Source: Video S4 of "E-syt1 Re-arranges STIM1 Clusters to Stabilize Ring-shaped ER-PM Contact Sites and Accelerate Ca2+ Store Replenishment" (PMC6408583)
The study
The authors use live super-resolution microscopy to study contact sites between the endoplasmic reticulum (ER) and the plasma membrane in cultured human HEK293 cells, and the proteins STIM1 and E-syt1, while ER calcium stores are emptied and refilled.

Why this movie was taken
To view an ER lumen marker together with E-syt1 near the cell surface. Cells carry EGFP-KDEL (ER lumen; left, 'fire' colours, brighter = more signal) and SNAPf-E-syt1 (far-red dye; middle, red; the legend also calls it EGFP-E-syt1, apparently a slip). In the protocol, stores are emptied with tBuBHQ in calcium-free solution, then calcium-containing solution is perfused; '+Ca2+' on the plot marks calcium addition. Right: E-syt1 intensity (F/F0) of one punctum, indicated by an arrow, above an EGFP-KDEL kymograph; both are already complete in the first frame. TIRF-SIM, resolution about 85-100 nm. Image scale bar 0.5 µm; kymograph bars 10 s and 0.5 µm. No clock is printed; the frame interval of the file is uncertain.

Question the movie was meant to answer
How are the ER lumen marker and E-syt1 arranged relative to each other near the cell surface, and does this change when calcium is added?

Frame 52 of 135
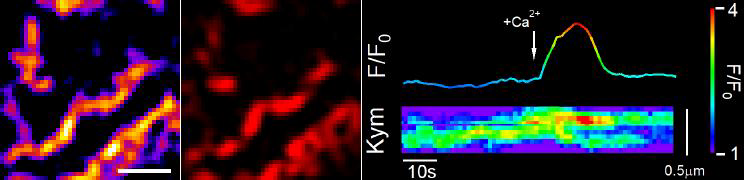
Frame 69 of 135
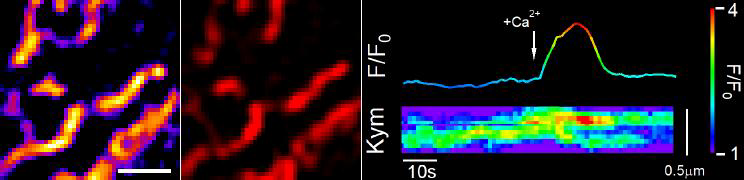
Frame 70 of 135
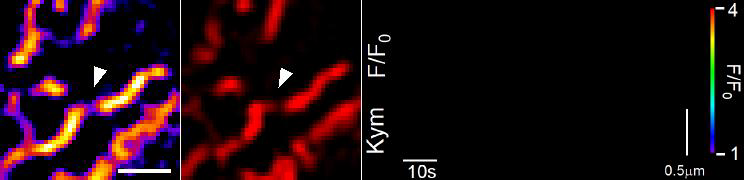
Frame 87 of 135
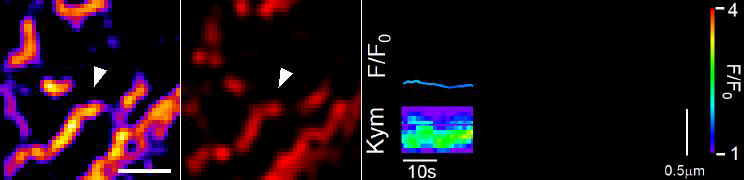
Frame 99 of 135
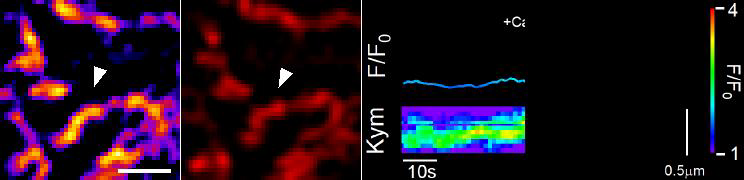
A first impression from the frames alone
Two kinds of similarly small lumen holes: E-syt1 borders the pre-calcium ones but fills the post-calcium ones. Seen: before calcium (about frames 46-58) the thick ER opens small holes in KDEL, and E-syt1 there is also patchy or loop-like around dark openings. After calcium (frames 110-129) the inner and outer lobes show similarly small KDEL holes, but with a compact E-syt1 core in the centre. Inference: the first type looks like a fenestra with no ER in the middle. The second looks like ER membrane that is still present but has lost visible lumen. The pre-calcium openings act as a partial internal control, because the E-syt1 channel can resolve at least some holes. The filled cores are then less likely to be only far-red blur, although display saturation still weakens the argument.

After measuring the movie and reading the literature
Calcium-linked holes hold E-syt1; earlier holes mostly don't
In one small field of one cell, gaps in the near-surface ER before calcium were usually also gaps for the tether protein E-syt1 (18 of 20), whereas most ER rings seen after calcium had E-syt1 concentrated at their centre (8 of 10).

The decisive tests cannot be run on this video: unsaturated raw profiles, a general ER-membrane marker in the same cell, and electron tomography. What follows describes one small field of one cell.

Gaps in the ER lumen marker appear before and after calcium returns. The reader proposed that E-syt1, anchored in ER membrane, borders the early gaps but fills the late ones. The pixels agree. An automatic search for enclosed KDEL minima found E-syt1 unfilled in 18 of 20 early tracks (detection median centre/rim 0.59) and filled in 8 of 10 late tracks (1.21). Some early tracks recur at the same place, so independent holes are fewer. The marked inner lobe is filled in 15 of 15 detections, including unsaturated frames; the outer lobe is also filled but mostly saturated.

As a control for blur, the early holes are useful but imperfect: they are about 20% larger in radius and deeper. Only 3 early tracks match the late ones; none is filled, against 7 of 7 late. If E-syt1 simply followed the lumen through the extra width seen on tubules, early holes would look much as they do (10 of 20 above prediction), whereas 9 of 10 late holes exceed it. With twice that blur, 7 of 10 still exceed it. A small hollow ring can close at poor resolution, so this rival is weakened, not excluded.

Other movies give partial help. Sec61beta rings after calcium are filled in 8 of 8 early and 16 of 18 later tracks, with E-syt1 on EGFP, but that movie has one early hole. The STIM1 movies do not show the contrast: Video S2 is mixed throughout, and the Video S5 ring is neutral at 0.99. Within the main movie two early tracks are filled and two late loops are not.

The early holes resemble the nanoholes known from ER sheets. For the late cores, 'membrane kept, lumen lost' is only partly supported: the paper itself reports that E-syt1 puncta lack KDEL and also Sec61beta, and its model bends the ER away from the surface there. A thin crowded domain and a dip in the evanescent field cannot be told apart. Cause is untested.

The filled rings are the paper's headline, shown also with endogenous E-syt1 in A2058 cells. What is left is a modest internal control: ordinary holes are resolved as holes in the same E-syt1 channel, which supports the published claim without changing it.

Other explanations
A. Hollow E-syt1 ring blurred shut (about 15%). For: a simulated ring of 70-80 nm radius fills at FWHM 120-140 nm; early holes are ~20% larger, so an imperfect control; 3/10 late tracks do not exceed the 1.6 px prediction. Against: 0/3 matched early tracks vs 7/7 late filled; 9/10 late tracks exceed prediction at 0.8 and 1.3 px; 1.6 px would nearly fill the early holes, yet 15/20 are at or below that prediction.

B. Display saturation (about 5% for the inner lobe; cannot be dismissed for the outer lobe's value). For: outer-lobe cores 85% saturated. Against: 26 unsaturated late detections give 1.37; clipping flattens a peak, it does not make one.

C. ER dips away from the surface at the ring centre, dimming KDEL by TIRF depth (the paper's Fig. 5c). About 35% within the favoured explanation. Untested.

D. Thin or crowded ER domain with E-syt1 that excludes luminal EGFP and Sec61beta. About 45% within it. Untested. The remaining 20% is other geometry, e.g. E-syt1 on ER too thin or sparse to show the other markers.

E. Misregistration (<5%): shift <=0.5 px.

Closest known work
Nearest: PMC6408583 (source, opened). Same: rings filled by E-syt1 and lacking KDEL and Sec61beta. Left as new: only the comparison with unfilled pre-calcium holes in the same channel.

PMC6314542 (Schroeder 2019, opened by passages): dynamic nanoholes in ER sheets with KDEL and Sec61beta, live COS-7, STED. Same kind as the early holes; no E-syt1, calcium step or TIRF in those passages.

PMC8995094 (Henry 2022, opened by passages): EM of cortical ER in HEK-293T with E-Syt1; cisternae lengthen on depletion, shorten on calcium return, 12-15 nm gap; questions Kang et al.'s 12 nm approach. No ring or lumen collapse described in those passages.

PMC6863393 (yeast tricalbins, abstract only, not opened): curved ER at contacts; a lead only.

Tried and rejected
- Misregistration: rejected, <=0.5 px.
- Saturation as sole cause: rejected for the inner lobe; open for the outer lobe's value.
- Extra far-red blur: rejected at 0.8 and 1.3 px (9/10 late tracks exceed it); weaker at 1.6 px (7/10).
- Equal hole size: rejected; about 20% difference in radius.
- A strict before/after rule: rejected; 2/20 early filled, 2/10 late unfilled.
- Repeat in STIM1 movies S2 and S5: not found.
- Full contrast in the Sec61beta movie: not testable, 1 early track.

